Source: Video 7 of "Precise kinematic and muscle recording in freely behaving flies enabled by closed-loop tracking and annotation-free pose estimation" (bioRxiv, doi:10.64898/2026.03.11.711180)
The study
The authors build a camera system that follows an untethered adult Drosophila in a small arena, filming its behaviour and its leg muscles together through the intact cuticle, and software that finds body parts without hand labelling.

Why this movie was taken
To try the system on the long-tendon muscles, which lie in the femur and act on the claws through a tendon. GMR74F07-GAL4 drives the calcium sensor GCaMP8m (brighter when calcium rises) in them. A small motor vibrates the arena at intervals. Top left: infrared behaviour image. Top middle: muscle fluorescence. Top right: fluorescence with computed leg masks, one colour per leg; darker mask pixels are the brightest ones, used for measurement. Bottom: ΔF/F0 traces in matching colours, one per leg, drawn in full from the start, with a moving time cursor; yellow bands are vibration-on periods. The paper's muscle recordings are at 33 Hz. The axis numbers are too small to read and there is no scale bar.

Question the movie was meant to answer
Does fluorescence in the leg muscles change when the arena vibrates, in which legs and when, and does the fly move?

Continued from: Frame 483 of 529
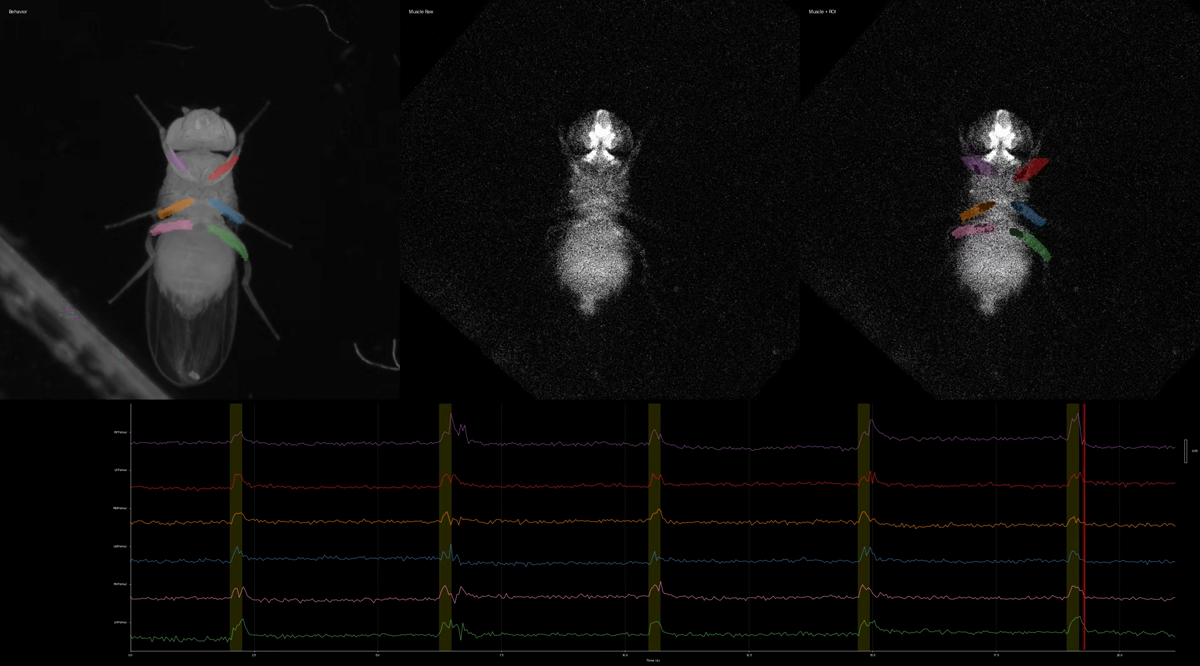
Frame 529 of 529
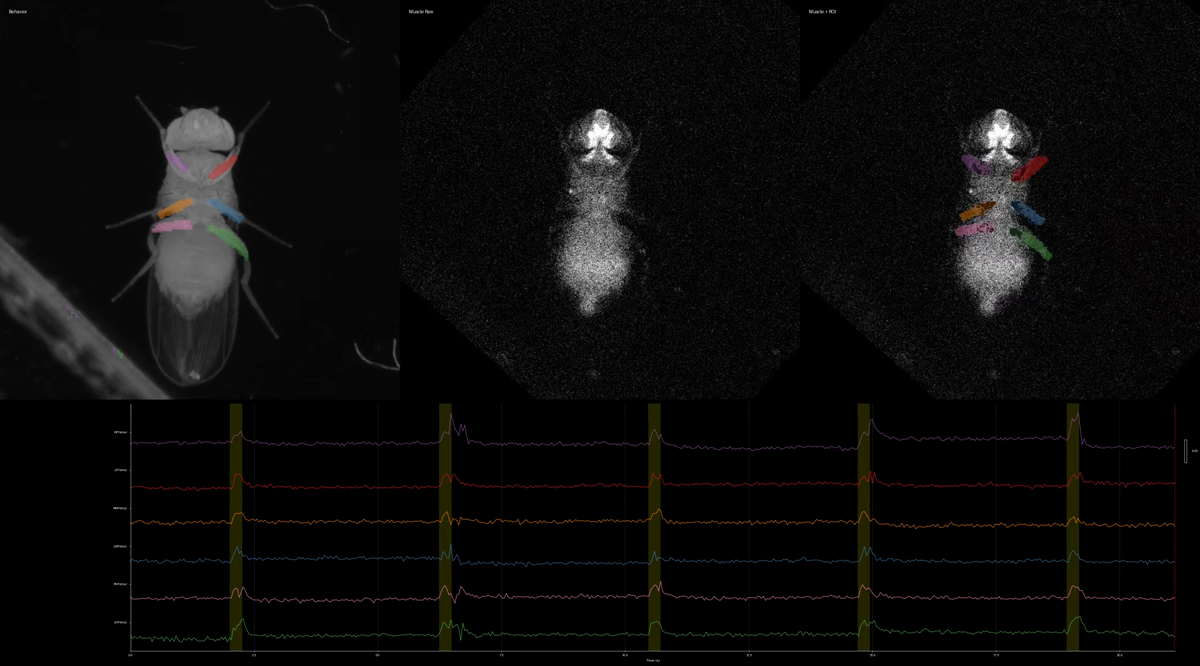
The long-tendon muscles of all six legs stay near resting calcium to the end of the recording. The fly stands quietly in its last corrected stance: the femora are dim, no foot steps, and the traces only fluctuate. The hind feet may settle very slightly inward, as after the first and third vibrations, without a calcium burst. The right front trace stays flat at about its level before the fourth vibration, now that the femur is clear of the bright head, further supporting overlap as the main cause of the earlier plateau.

Across five exposures, this fly therefore answered vibration with brief recruitment of the grip muscle in every leg, starting before any step. Stepping followed with variable legs and timing, so bracing is the consistent part and stance correction the flexible part. Leg mechanosensors probably provide the drive, but the movie does not test the pathway, and later peaks around steps remain partly confounded by displacement.

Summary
The long-tendon muscle in each femur pulls on the claws. GCaMP8m reports its calcium, not its force. The fly stood quietly with dim femora and near-flat traces until the first vibration (about frames 51–57). Four more followed at about frames 157–163, 263–269, 369–375 and 475–481. Each time, calcium rose in all six legs within a few frames, before any visible step, and mostly returned to rest within several frames of vibration ending, later in some stepping or planted legs. The fly probably gripped and braced first, then corrected its stance with separate steps late in the vibration or just after it, while the body shifted a little rearward. Both hind legs stepped in the first response (frames 55 and 57). In the second, the right middle, right hind, left hind and finally right front legs stepped (163–172), and in the third only the right hind (268). Around the end of the fourth, the right middle, left front and right hind legs stepped (375–379); during the fifth, the left hind, then the right front once it had ended (478 and 482). Between responses the fly stood without walking or comparable calcium bursts, although it twice extended its proboscis (about frames 221–237 and 328–350) with flat leg traces. The early response showed no evident habituation.

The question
Yes: fluorescence rises in all six legs at each of five vibrations, and the fly moves, but by isolated steps rather than walking. For this fly, the movie answers clearly which legs respond and when, and whether the fly moves. Frames 159, 371 and 477 show raised traces and bright femoral patches with feet still planted; frames 51, 263 and 529 show quiet baselines. A companion vibration recording, apparently the calcium-insensitive GFP control, shows constantly bright patches at the femur bases, small lasting trace offsets when posture changes and some brief excursions with movement, but no shared six-leg transient. That supports a calcium origin for the early rise. How much of each later peak is calcium is answered only partly: the right front plateau after frame 377 probably reflects overlap with head glow, but that leg's peaks stand well above it. One fly cannot establish generality, and the sensory pathway was not tested.

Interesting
1. Recruitment was shared by all legs, but stepping varied. A common grip response may precede a separate, posture-dependent correction. The order is fairly certain; the two-stage control is a guess. Vibration-sensing club neurons connect indirectly and weakly to long-tendon motor neurons, a proposed route to freezing (PMC12048489), which would fit the first stage. Silencing them, or varying starting posture and vibration strength, could separate the stages.

2. Claw muscles seem to release for a swing and regrip at landing. In many steps that leg's trace fell in or just before the frame of the swing (for example right middle at 163, right hind at 165, left hind at 168, left front at 376, right front at 171 and 481), and hind and left front traces often rebounded after landing. Hind tibiae, clear of the body glow, flashed briefly at steps (166, 168, 268, 380). Confidence is moderate: the left hind steps at 55 and 478 showed no clear dip, and moving femora still add some signal. A calcium-insensitive reference fluorophore and high-speed claw imaging would test this.

3. The widened hind stance persisted without resolvable calcium bursts, and the hind feet sometimes settled inward (frames 125 and 335). Passive attachment or other muscles may hold posture cheaply. The flat traces are clear, but weak tonic activity is not excluded. Imaging other leg muscles, or measuring detachment force while silencing long-tendon motor neurons, would help.

